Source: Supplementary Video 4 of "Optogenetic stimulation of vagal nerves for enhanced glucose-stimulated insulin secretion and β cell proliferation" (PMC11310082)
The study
The authors use ChAT–ChR2 mice, which express the blue-light-gated channel ChR2 (fused to EYFP) in cholinergic neurons, including vagal nerves. In one method, light-emitting lanthanide microparticles are placed in the pancreatic ducts; near-infrared (NIR) light applied from outside makes them emit blue light next to nerve fibres in the pancreas.

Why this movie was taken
To record intestinal movement before NIR stimulation, for comparison with a paired movie after stimulation starts. The mouse is anaesthetised, the abdomen opened and the intestines exposed. Single colour view through a stereo microscope; no fluorescence is shown. Dark blue spots are tissue dye put on the intestine as marks. One mark is followed with motion-tracking software (Kinovea), which draws its path in blue. The pale strip is a size reference; a green line along it carries a length label, apparently 0.50 cm (small print). Motility was measured over 10 s per period; no clock is printed. The caption does not state the particle type, presumably blue-emitting.

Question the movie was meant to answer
How, and how far, does the marked intestine move during the period before NIR stimulation?

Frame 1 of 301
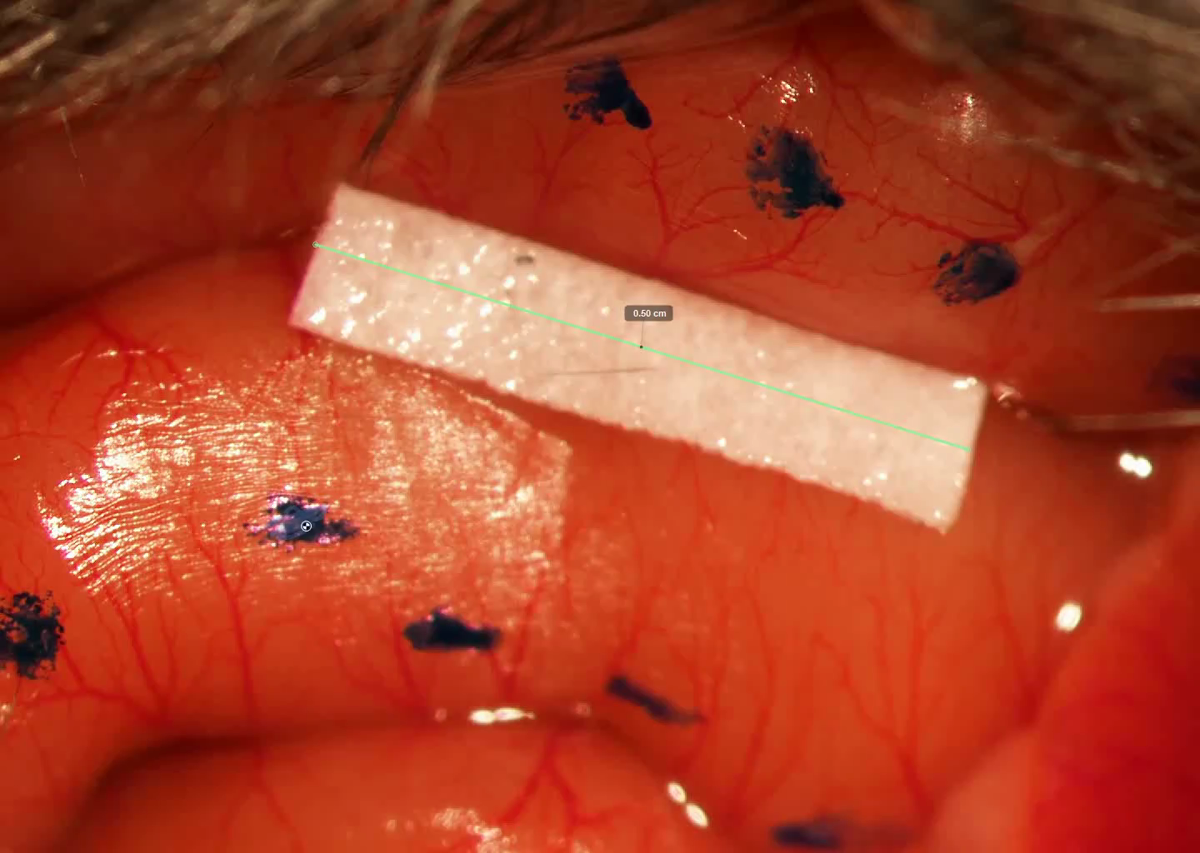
The exposed loops are living intestine, whose wall moves by coordinated contraction of an inner circular muscle layer, which narrows the lumen, and an outer longitudinal layer, which shortens the loop. In mouse small intestine, interstitial cells of Cajal are known to pace this muscle with slow waves at roughly 30–40 per minute, so a 10 s record should span several cycles. Enteric neurons decide which waves become strong contractions: cholinergic motor neurons excite the muscle, while nitrergic and purinergic ones relax it. Vagal cholinergic fibres act mainly by driving these enteric circuits. The experiment will ask whether light-activating ChR2-bearing nerves changes gut movement; this record supplies the unstimulated baseline, which anaesthesia and surgical exposure may already have altered.

The wall appears perfused, with filled vessels branching around the loop, and the marked segment is smoothly rounded, without an obvious constriction ring. Fine surface ridges run roughly along the loop, probably reflecting longitudinal muscle bundles or serosal folds. The tracker sits on one dye mark and has drawn no path yet, so a single frame cannot tell rest from mid-contraction. Because neighbouring loops and breathing can carry a segment passively, spacing between marks will help separate local contraction from whole-loop displacement.

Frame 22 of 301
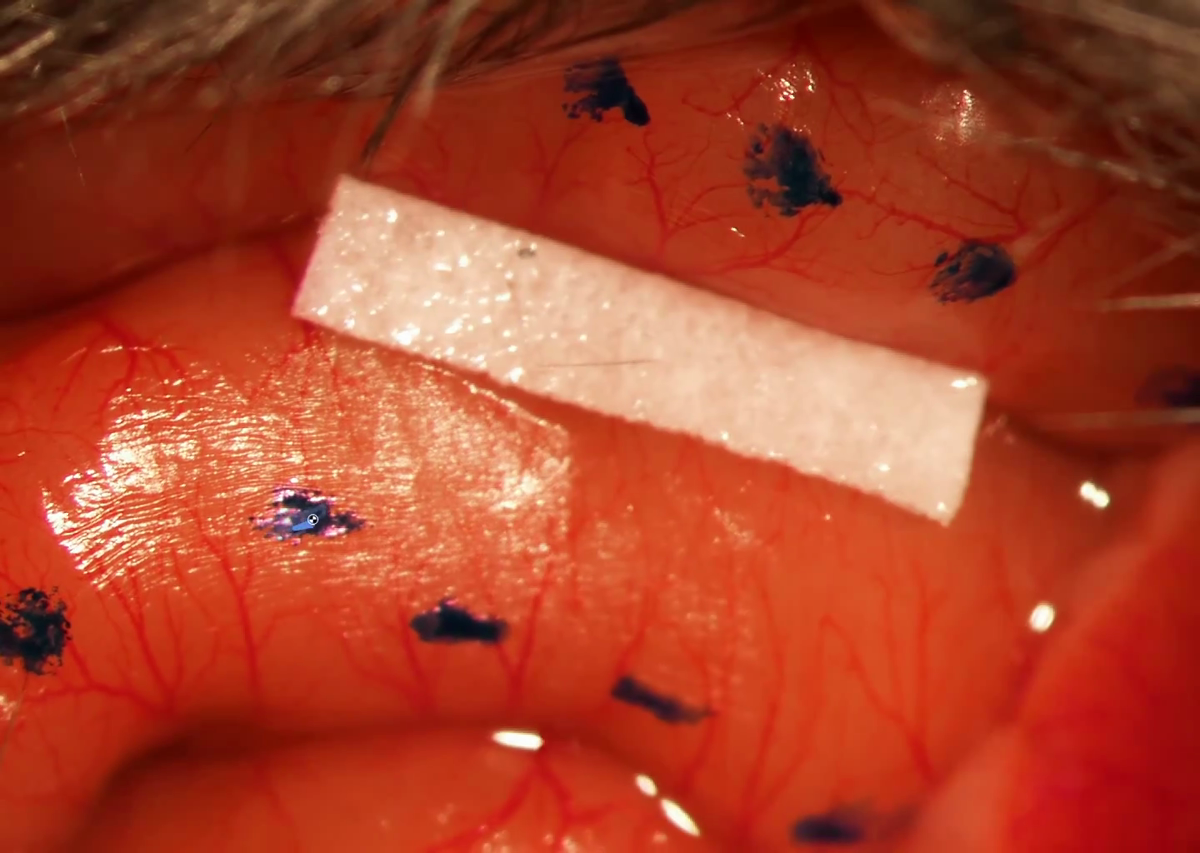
The marked loop is shifting slightly, mostly as a unit: the tracked mark travels only about 70 µm toward the loop lying under the scale strip. Its spacing from the next mark along the loop stays close to 1.3 mm and no constriction ring appears, so the muscle under it shows no clear local shortening. The mark farthest along, near the deep-red neighbouring loop, moves more, roughly 150 µm. Wet-surface highlights there also slide, so that wall is changing its tilt. Low-amplitude contraction farther along, or a neighbouring loop pressing on it, could both do this.

The upper loop's marks end almost where they began, so the net shift belongs mainly to the lower loop. Just before this frame, however, both loops and the strip jerk together by a little over 100 µm, peaking near 0.6 s, and return, as probably happens with a breath. If the record spans 10 s, about 0.7 s has passed, under half an expected slow-wave cycle, too short to establish a rhythm.

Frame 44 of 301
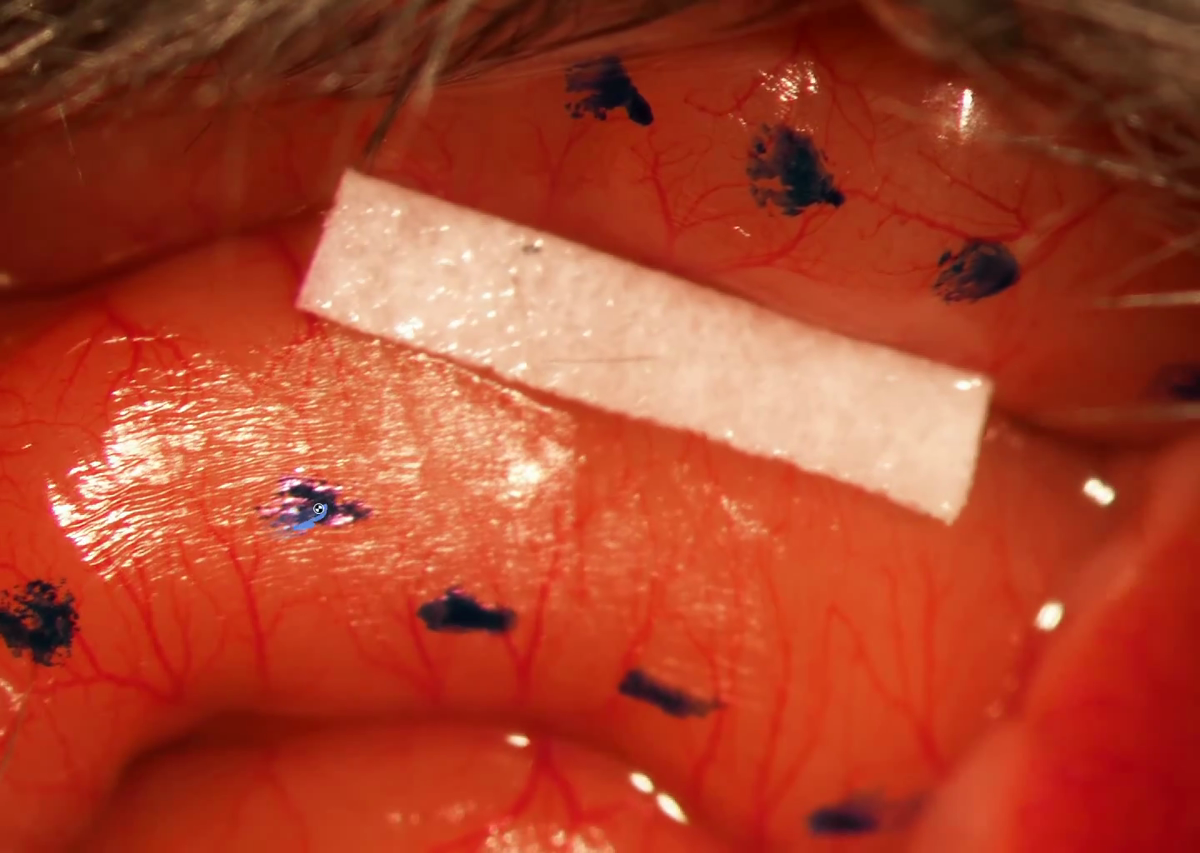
The lower loop keeps shifting the same way, still without shortening along its length under the tracked mark. That mark travels about 130 µm farther toward the scale strip by roughly 1.3 s, and its distance to the next mark is unchanged, so this wall is probably being carried. The upper loop moves much less, about 60 µm and mostly lengthwise, so shared body motion explains only part of the shift. The strip rises with the loop.

The farthest mark again moves most. The visible wall between the next mark and the crease with the loop below widens from about 0.72 to 0.77 mm, and the highlights there shrink as the surface re-tilts. The loop is therefore rolling its lower flank into view, widening as circular muscle relaxes, or both. A push from a neighbouring loop or shifting contents could drive the roll.

At the very end both loops slip back together, the tracked mark by about 50 µm, probably the onset of another breath. After about 1.4 s, nearly one expected slow-wave cycle, the slow drift itself has not clearly reversed, so no pacemaker-linked oscillation is evident yet.

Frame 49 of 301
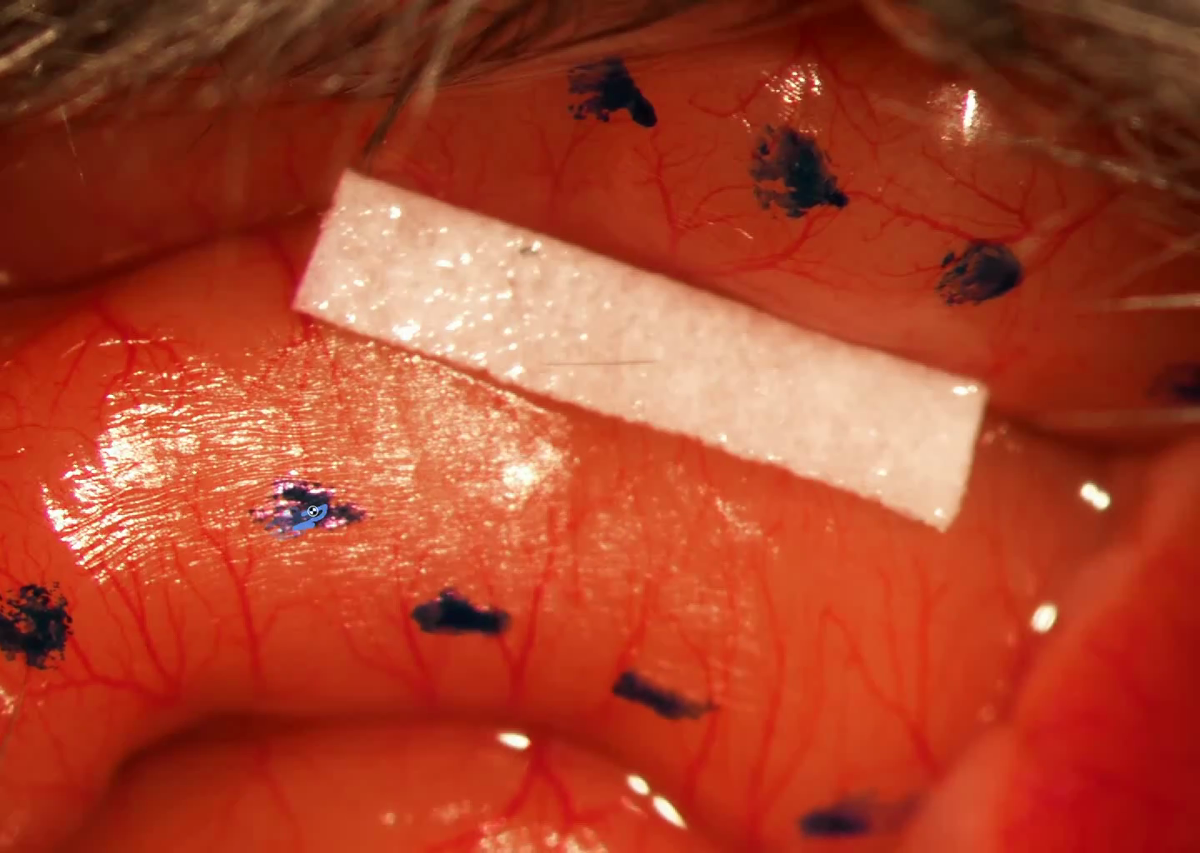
The exposed gut is jolted as a whole, most likely by a breath, rather than by its own muscle contracting. The tracked mark swings about 120 µm, back along the loop and slightly away from the scale strip, peaks about 0.1 s in, and has recovered more than half of that by the end. The strip and the upper loop also swing out and back, the upper loop by less, as expected if the diaphragm pushes on loops that are coupled unequally to the body wall.

The marked wall itself stays rigid: spacing to the next mark does not change at the peak, and no constriction ring forms. The farthest mark swings somewhat more, about 160 µm, perhaps because that end is held less firmly.

This is the second such jolt, roughly 0.9 s after the first. That implies about 65 per minute, plausible for anaesthetised breathing (mice under isoflurane breathe at about 40–90 per minute depending on depth [PMC10769950]) and faster than the expected slow waves, though two events do not prove a rhythm. The tracked path therefore probably includes respiratory motion as well as any gut motility. The lower loop's remaining 50 µm offset may be incomplete recoil.

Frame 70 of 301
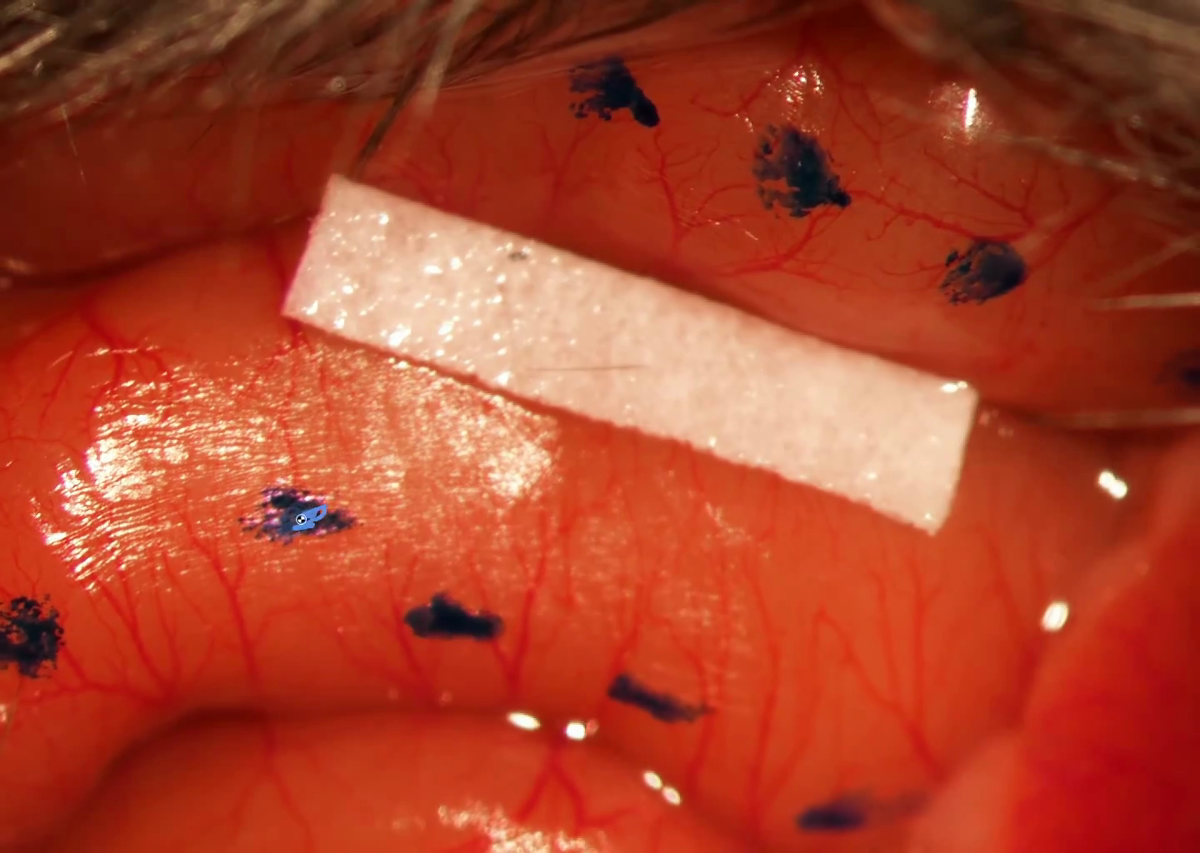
The lower loop now drifts back, carried and slightly rotated rather than visibly shortening. The tracked mark briefly finishes its recoil, then glides about 110 µm back along the loop and away from the scale strip. It nears the start of its drawn path, so the earlier drift has reversed. The strip follows, while the upper loop first moves the other way and ends about 20 µm off, arguing against whole-body motion.

The gradient has also flipped: the farthest mark ends only about 40 µm away, and slightly toward the upper loop. Neighbouring marks keep their spacing within about 2%, near the measuring limit, and no constriction ring forms. Between the next mark and the crease, however, the visible wall shrinks by about a tenth, and the highlight along the crease stretches and then splits. The loop is probably rolling its lower flank back out of view; weak circular contraction there, or pressure from the loop below, is also possible.

One out-and-back in roughly 2.3 s is near slow-wave timing, but one cycle cannot establish pacemaker activity. The slow glide differs from the earlier jolts.

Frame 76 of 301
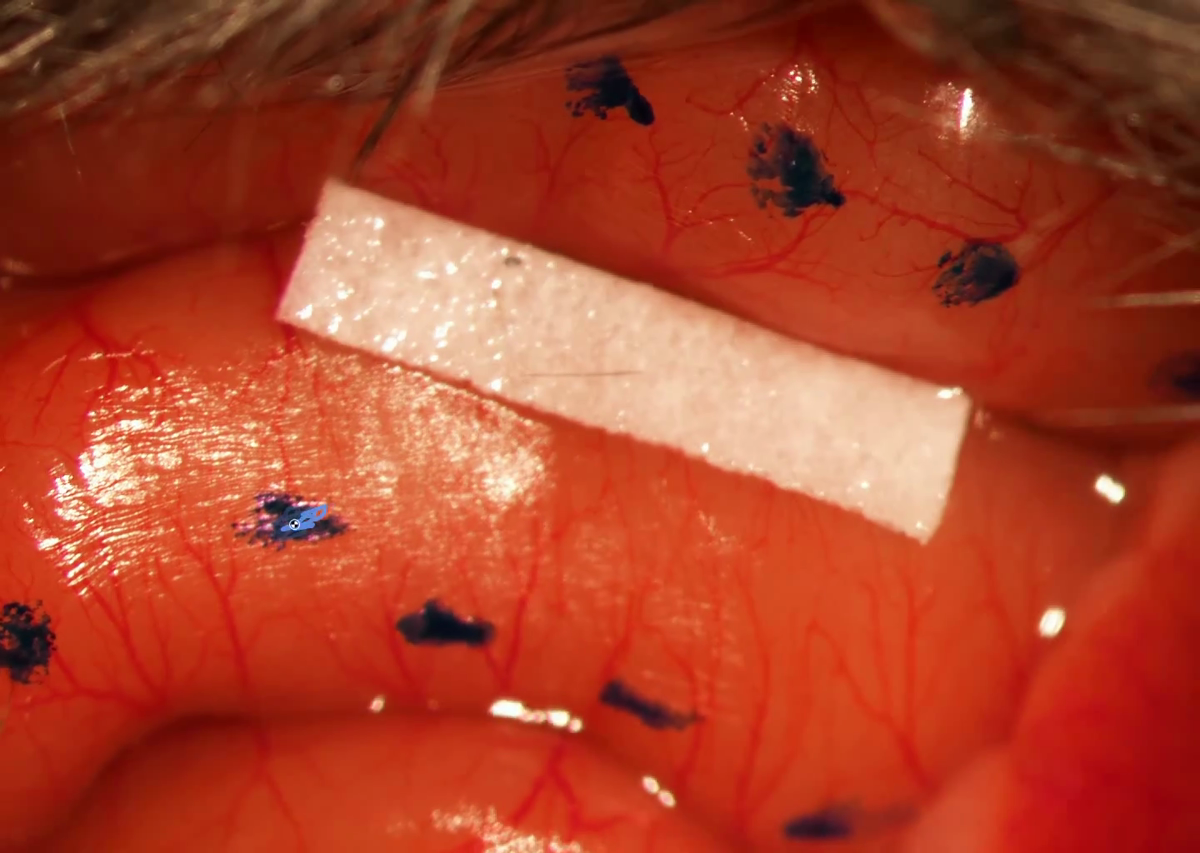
The exposed gut is jolted again as a block, which strengthens the breathing explanation. The tracked mark swings about 150 µm back along the loop and slightly away from the scale strip. It peaks roughly 0.13 s in and recovers more than half by the end, leaving it about 60 µm from where it started. The strip and upper loop swing the same way and begin returning together, unlike the preceding slow glide, when the two loops moved differently.

Spacing to the next mark stays unchanged and no constriction ring forms, so local shortening along the loop remains undetected. The farthest mark swings more, about 220 µm, perhaps because that wall is less restrained.

This third jolt follows the second by about 0.9 s, like the first interval, so about 65 per minute now looks like a repeated respiratory rhythm. Crease highlights merge and stay merged during recoil, suggesting that the loop surfaces are still re-tilting. Unfinished recoil and continuing slow drift cannot yet be separated.

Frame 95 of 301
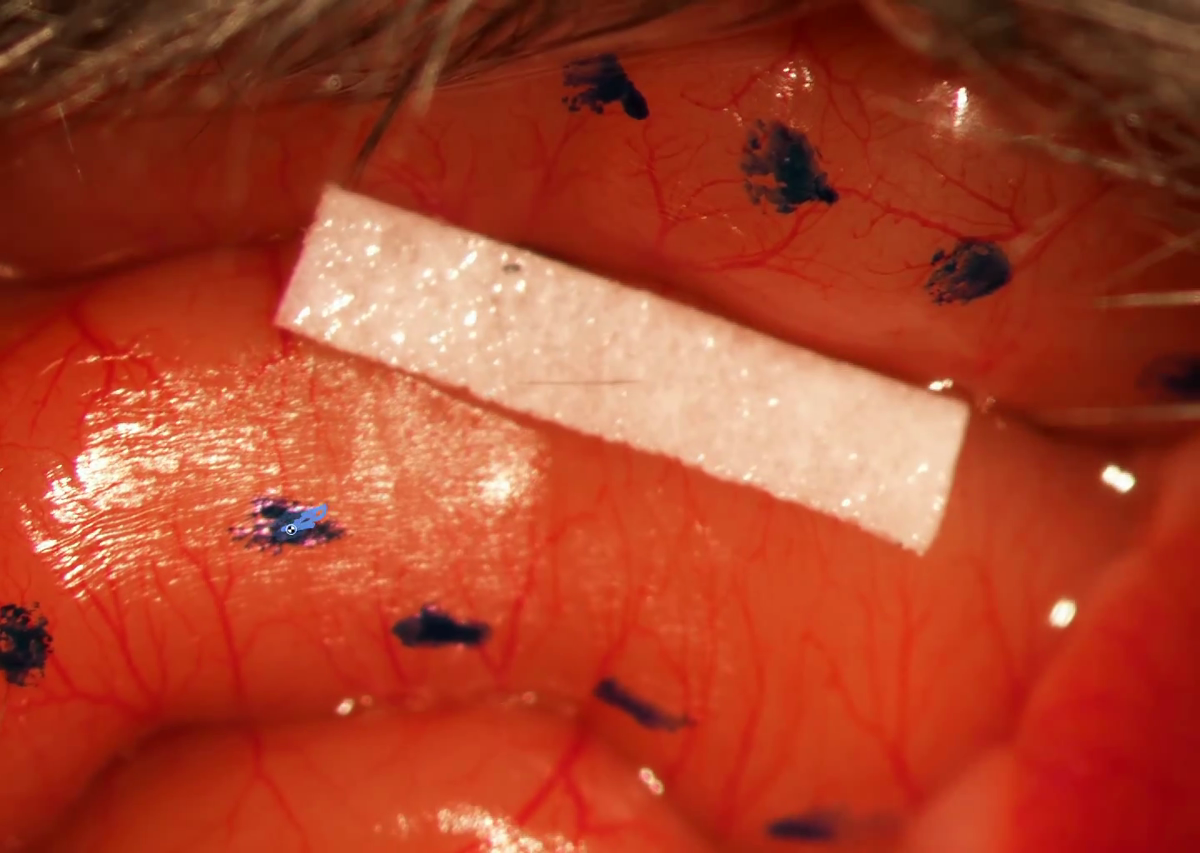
The lower loop first finishes recoiling from the third jolt and then creeps slowly away from the scale strip. The tracked mark regains only about 30 µm and then drifts roughly 35 µm over about 0.4 s. Its spacing to the next mark shortens by little more than 1%, staying near 1.3 mm with no constriction ring, so the muscle beneath it still shows no clear shortening along the loop.

Farther along, movement is larger. The far end of the strip sinks by about 70 µm, the farthest mark eases back about 80 µm, and highlights along the crease fade and shift, so the surfaces there are still re-tilting. The lower loop is probably settling and rolling, through relaxation, redistributed contents or a neighbour moving away.

Just before the end, both loops move back together, the tracked mark by about 40–50 µm and the farthest by more. This common start, about 0.8 s after the third jolt began, fits a fourth breath, though only its onset is visible. The farthest mark's spacing narrows about 3%, but tilt and blur there prevent attributing this to longitudinal shortening.

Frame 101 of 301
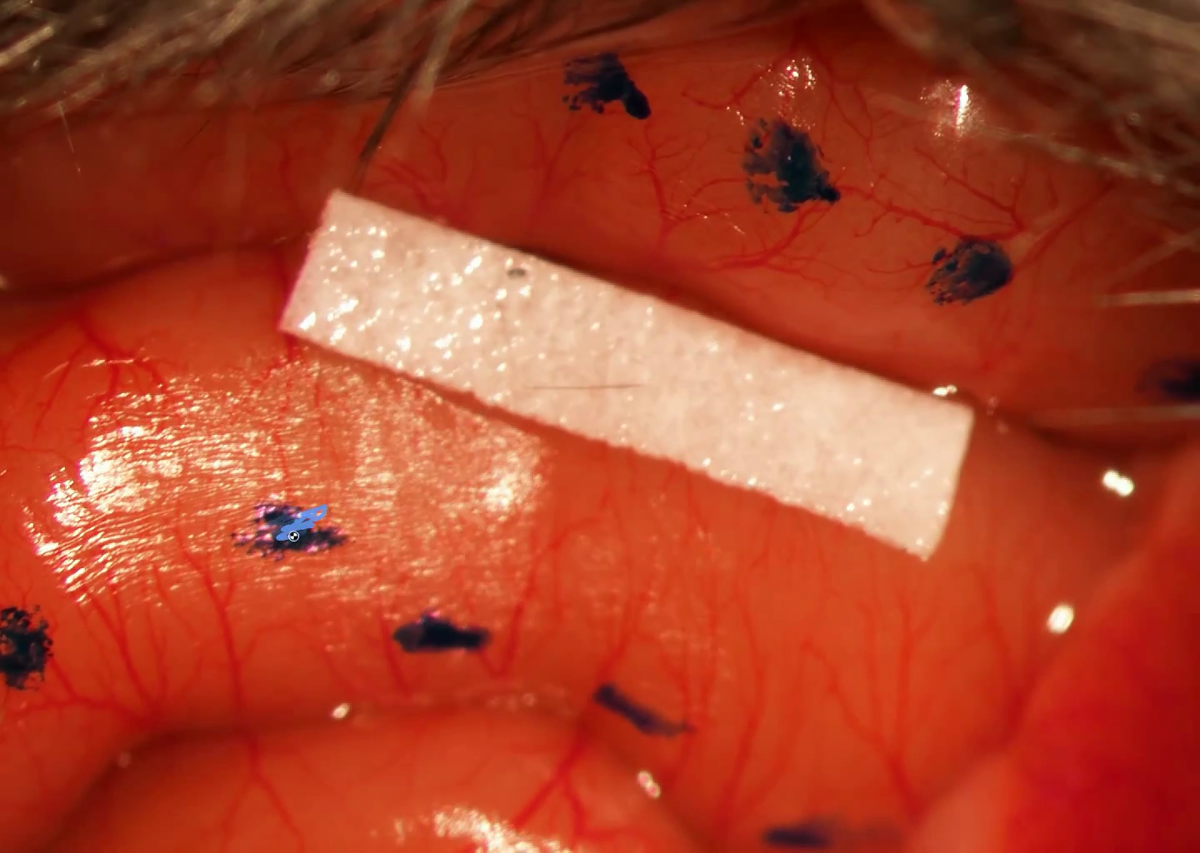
The fourth jolt runs its course, and it again looks like a breath moving the exposed gut rather than a contraction. The tracked mark continues back along the loop and away from the scale strip by roughly 115 µm, on top of the onset already seen. It peaks about 0.1 s in and then recoils. The upper loop swings the same way by about 85 µm and returns almost fully by the end. Peak to peak, this jolt follows the third by about 0.8 s, so the three intervals (0.9, 0.9, 0.8 s) suggest nearly 70 breaths per minute.

The lower loop regains its position along its length but stays about 50 µm farther from the strip. Its farthest mark keeps a similar or slightly larger offset. Because the upper loop has recovered, this remainder probably reflects slower recoil or continued settling of the lower loop. Spacing to the next mark is within 1% and no constriction ring forms, so this wall still shows no clear shortening along its length.

